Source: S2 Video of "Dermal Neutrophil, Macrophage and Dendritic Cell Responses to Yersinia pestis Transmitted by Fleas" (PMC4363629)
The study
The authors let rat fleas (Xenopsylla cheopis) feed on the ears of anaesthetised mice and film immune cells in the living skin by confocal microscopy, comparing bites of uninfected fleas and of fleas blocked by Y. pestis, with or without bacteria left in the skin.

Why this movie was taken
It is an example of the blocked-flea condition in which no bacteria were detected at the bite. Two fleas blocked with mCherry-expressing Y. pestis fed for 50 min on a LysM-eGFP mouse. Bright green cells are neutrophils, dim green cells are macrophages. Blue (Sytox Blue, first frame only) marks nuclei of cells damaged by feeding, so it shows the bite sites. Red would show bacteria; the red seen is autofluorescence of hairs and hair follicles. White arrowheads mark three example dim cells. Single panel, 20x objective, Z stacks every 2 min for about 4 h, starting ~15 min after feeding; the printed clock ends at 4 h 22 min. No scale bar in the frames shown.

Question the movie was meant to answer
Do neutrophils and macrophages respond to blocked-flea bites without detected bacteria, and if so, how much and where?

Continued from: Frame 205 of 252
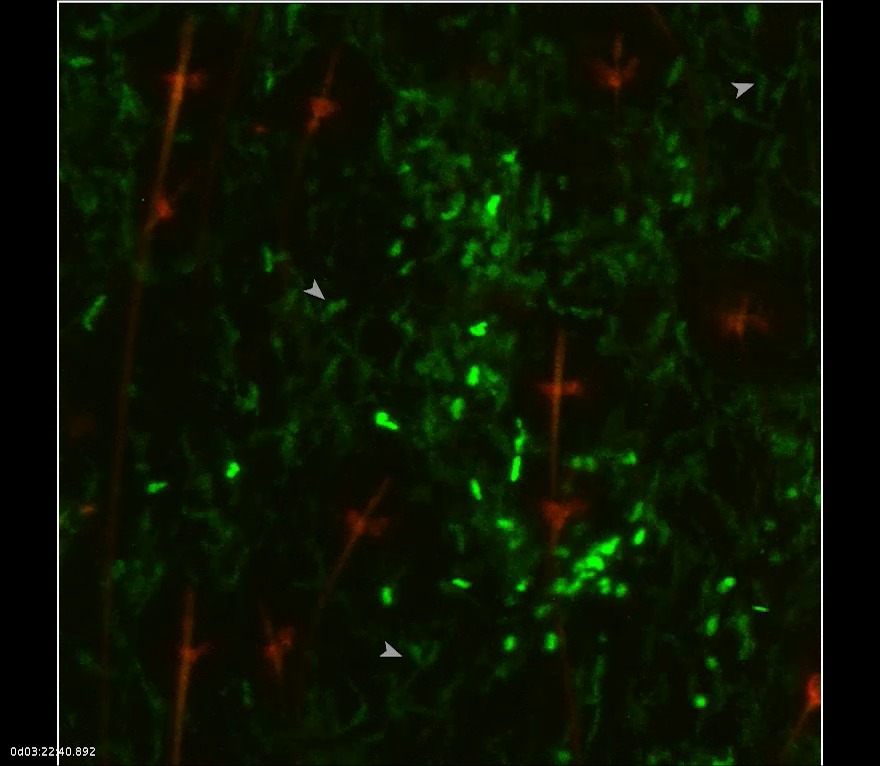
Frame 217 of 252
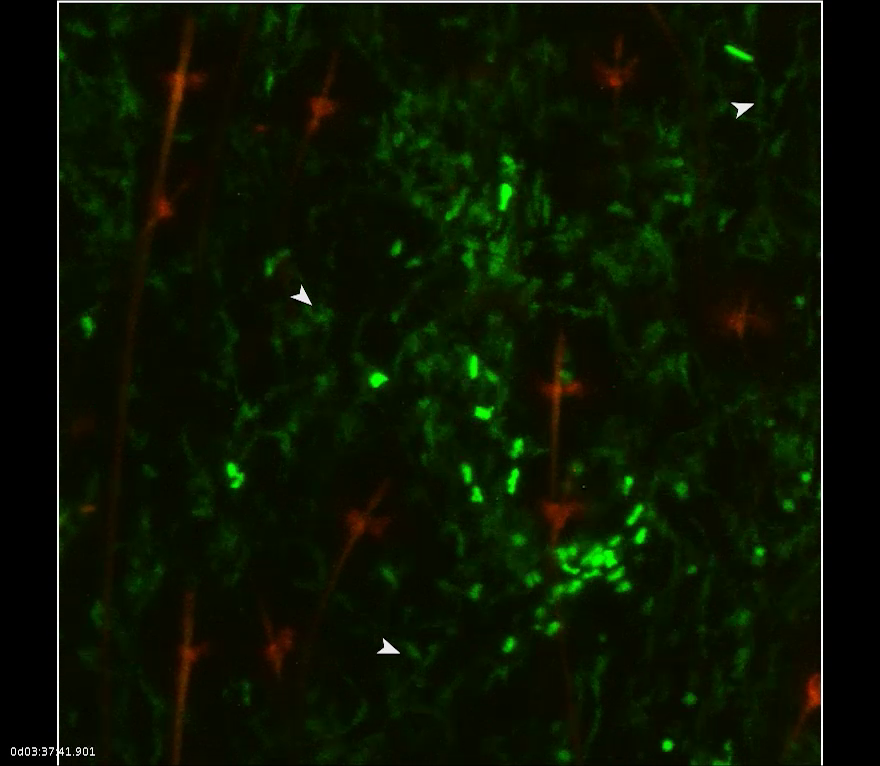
Several neutrophils beyond the follicle now drift back toward the follicle bite, so dispersal has given way to partial return. One crawls steadily along the flank for about 15 min until it meets a neighbour that had hardly moved. Two others meet by 208 min and separate, and one then continues in the same direction. On the follicle's other side, a third neutrophil edges toward the band's outer end. Such slow, individual returns suggest the focus still holds cells locally, perhaps through residual damage signals or cues from clustered neutrophils.

The band cycles from clump to long file and back, ending as a broader group of separate cells. It looks slightly fuller, but no more than in earlier swings. The cell inside the largest damaged site advances until about 210 min, then turns back but remains there, probably retained or searching. At the smaller bite a second neutrophil arrives by 213-215 and comes to rest against the one already there, so this site too now holds cells.

Rounded far-side neutrophils again change position in every view, fitting blood traffic, and a new rod-like cell is probably squeezed in a capillary. Two marked dim cells creep, one barely moves, and macrophages still do not converge on the band.

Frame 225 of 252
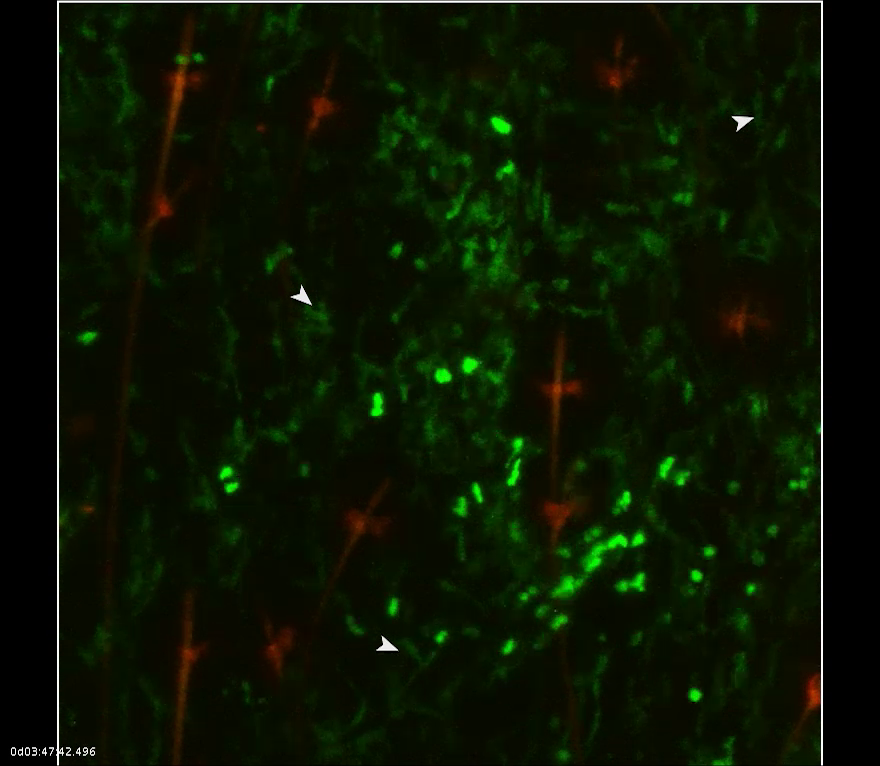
Some neutrophils move out from the follicle bite again, so the partial return was brief and did not mark a renewed pull. From 217 to 222 min the band tightens from a broad group into a file, and by 227 it is longer, with a few cells alongside. At its outer end several neutrophils separate and shift outward over successive scans, ending as a small group clear of the band. A dimmer cell near the inner end also crawls steadily away.

Beyond the follicle, one neutrophil moves off from the bite and rounds up beside a neighbour that stayed put, while two flank cells remain end to end, probably adherent. The neutrophil inside the largest damaged site advances again and reaches its far edge by 225-227 min, as a searching cell would. The pair at the smaller bite stays in contact, and dim macrophages lie around it in larger numbers than an hour earlier. Exploration with local holding at bites fits better than swarming.

The new rod-like cell is gone by 220 min, as expected of a transient capillary plug. One marked dim cell creeps and the other two barely move; none heads for the band.

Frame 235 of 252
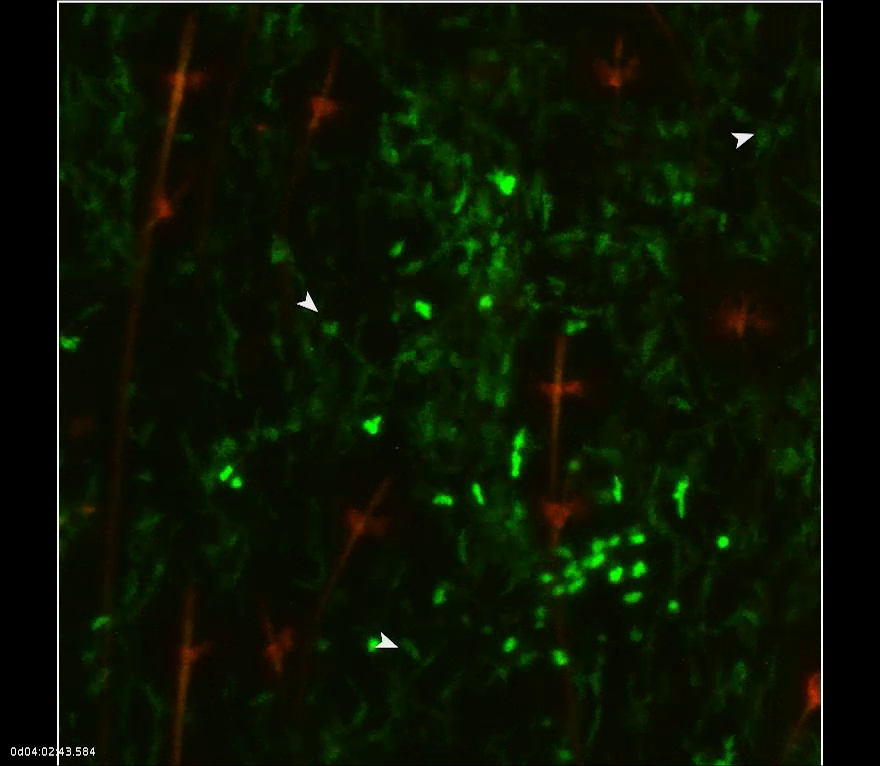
Neutrophils at the follicle bite are losing contact with one another without leaving, so the focus loosens more than it disperses. The file bunches at its middle by 230-233 min, then opens step by step into an array of separate, mostly rounded cells by 243, while the cluster beside it splits into single cells. The outer-end group has not gone on: its cells shift slightly back, and two appear to line up as one stretched shape, so its exit was only a short excursion.

Elsewhere neutrophils gather at the other bites. Two cells beyond the follicle move on, mostly after 238 min, to the largest damaged site, while the flank pair stays put. The one already there stretches, bends and doubles back from the edge, which supports local searching; why it turns is unknown. Two neutrophils remain together at the smaller bite, with dim macrophages around them.

A chain of round neutrophils passes the far side at 230-235 min and is mostly gone by 238, fitting blood flow. One marked dim cell creeps, and macrophages still do not converge on the band.

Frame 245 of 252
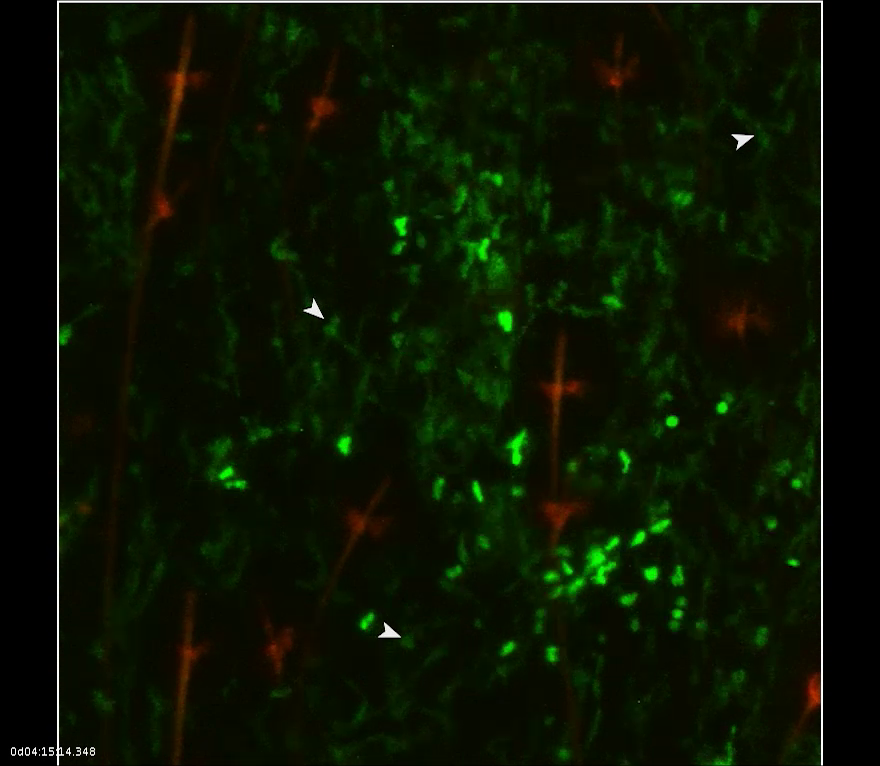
Neutrophils at the follicle bite re-gather after loosening, so the scattering I described was another swing in contact, not the focus breaking up. The separate cells draw together by 245-248 min, form a compact clump at 250-253, then stretch into a ragged file by 255. The stretched shape beyond the outer end resolves into two cells at 245 that shift inward, and at least one lines up with the file, so the neutrophils from that excursion are probably rejoining. Local cues, perhaps from the neutrophils themselves, still hold cells here four hours on, without clear growth.

Within the largest damaged site, two neutrophils approach, touch at about 248 min and separate. They seem to pass each other, one continuing toward the follicle, although they could have exchanged positions unseen. A third moves through the same site further from the follicle, so search directions remain mixed, while the flank pair shortens in place, probably adherent. The two neutrophils at the smaller bite hardly move, which suggests holding there.

Rounded far-side neutrophils still change in nearly every view, as in blood. The marked dim cells barely creep and macrophages do not converge on the band, but several remain at the smaller bite.

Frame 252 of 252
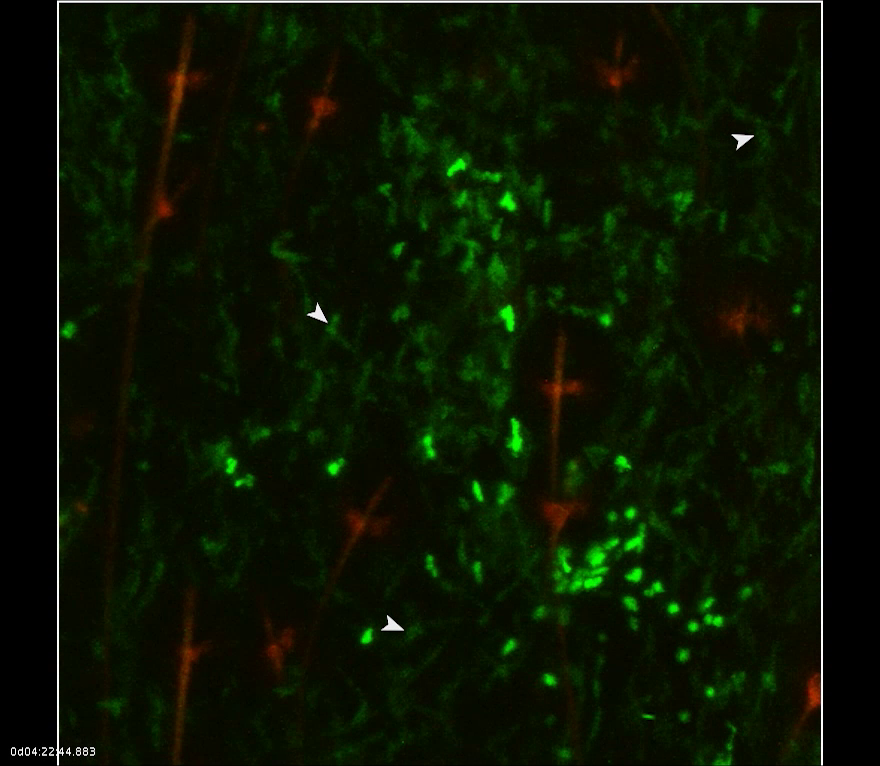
Neutrophils are still held at the follicle bite as the recording ends, without swarming. The extended file persists to 260 min, then by 263 shortens into a broader curved band with cells packed at its inner end. It is somewhat fuller than 20 min earlier but still smaller than at its largest, about 70 min. A chain of round neutrophils lies beyond the outer end at 263, and with no later scan I cannot tell blood traffic from emigration.

Within the largest damaged site, two neutrophils advance steadily away from the follicle. A third below them continues toward the follicle until about 258 min, then turns back. The pair at the smaller bite stays put, as do the flank cells. A rod-like cell at another follicle appears by 258 and is gone by 263, fitting a brief capillary plug.

Marked dim cells barely creep. Over four hours neutrophils formed one modest, lasting focus and later reached the other two bites in small numbers. A few macrophages moved into the smaller bite and probably into the damaged follicle area, but not into the band. With no bacteria detected, injury and flea saliva may suffice for this response, but undetected bacteria or their products remain possible.

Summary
A flea bite breaks cells and vessels in the dermis; damage signals and flea saliva can then activate endothelium and draw neutrophils out of blood. About 15 min after feeding, Sytox Blue marked several damaged sites, but neutrophils lined only the follicle bite. They built a dense band there, probably by arrest in a vessel and exit; its bright area roughly tripled by about 70 min on the clock, then fell by about a third or more to 200 min while the band alternated between clump and file. From about 70 min neutrophils crawled out, some only on excursions. A loose stream rounded the follicle at 127-160 min, then broke into individuals that paused, reversed and sometimes returned. From about 175-195 min a few neutrophils reached the smaller and the largest damaged sites and were held or searched there. Across the field, neutrophil area about doubled in four hours, and the focus still held at 263 min. Round cells appearing and vanishing between scans were probably in blood. Most dim macrophages crept little, but some moved into damaged areas that had been empty.

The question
The movie answers this partly. Neutrophils respond, modestly and mainly at one bite: the row in frame 1 becomes a band by frame 77 and remains in frames 119, 173, 217 and 252. A few reach the largest site (frames 205-252) and two settle at the smaller one (frames 217-252). Macrophages respond weakly and locally. At the smaller bite, dim cells covered almost none of the damaged area at first, about 12% at 100-117 min and about 20% at the end, more than at any undamaged spot checked. The damaged area beside the follicle also went from empty to about 20%, though out-of-focus neutrophils may contribute. At the largest site dim cells were dense throughout and did not increase. One marked dim cell moved about ten neutrophil diameters in 100 min, partly toward that site; another moved as far without approaching any bite. The study's uninfected-flea movie (S1) also shows a lasting neutrophil focus at one bite, so bacteria are not required for such a focus, while another blocked-flea movie without transmission (S3) ends in a tight swarm, so the response varies widely. One movie per condition cannot separate injury, saliva and undetected bacterial products.

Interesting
1. Neutrophils favoured one bite, although the largest damaged site attracted few until about 195 min. Vessel injury or saliva deposition may matter more than the number of dead cells; in S1, where vessels carry dye, the focus formed beside a vessel with bright dye deposits, and a salivary protein of another biting insect, the sand fly, attracts neutrophils directly [PMC8163758]. I am confident of the unevenness, not the cause. Labelling vessels and saliva, or comparing needle wounds with and without saliva, would test it.

2. The focus repeatedly tightened and loosened after its peak, while cells spread to other bites. Neutrophils may exchange short-range signals too weak to start a swarm, or a vessel or matrix may shape them. The rearrangement is clear; the mechanism is a guess. Tracking cells while blocking LTB4 receptors, with vessels and collagen imaged, would separate these.

3. At the smaller bite, dim macrophages entered from about 70 min, roughly 100 min before neutrophils settled there. Macrophages may sense dead cells independently of neutrophils, and might limit or invite the later neutrophils. I am moderately sure of the order, since some dim cells could be neutrophils out of focus. A macrophage-specific marker, with or without neutrophil depletion, would test it.

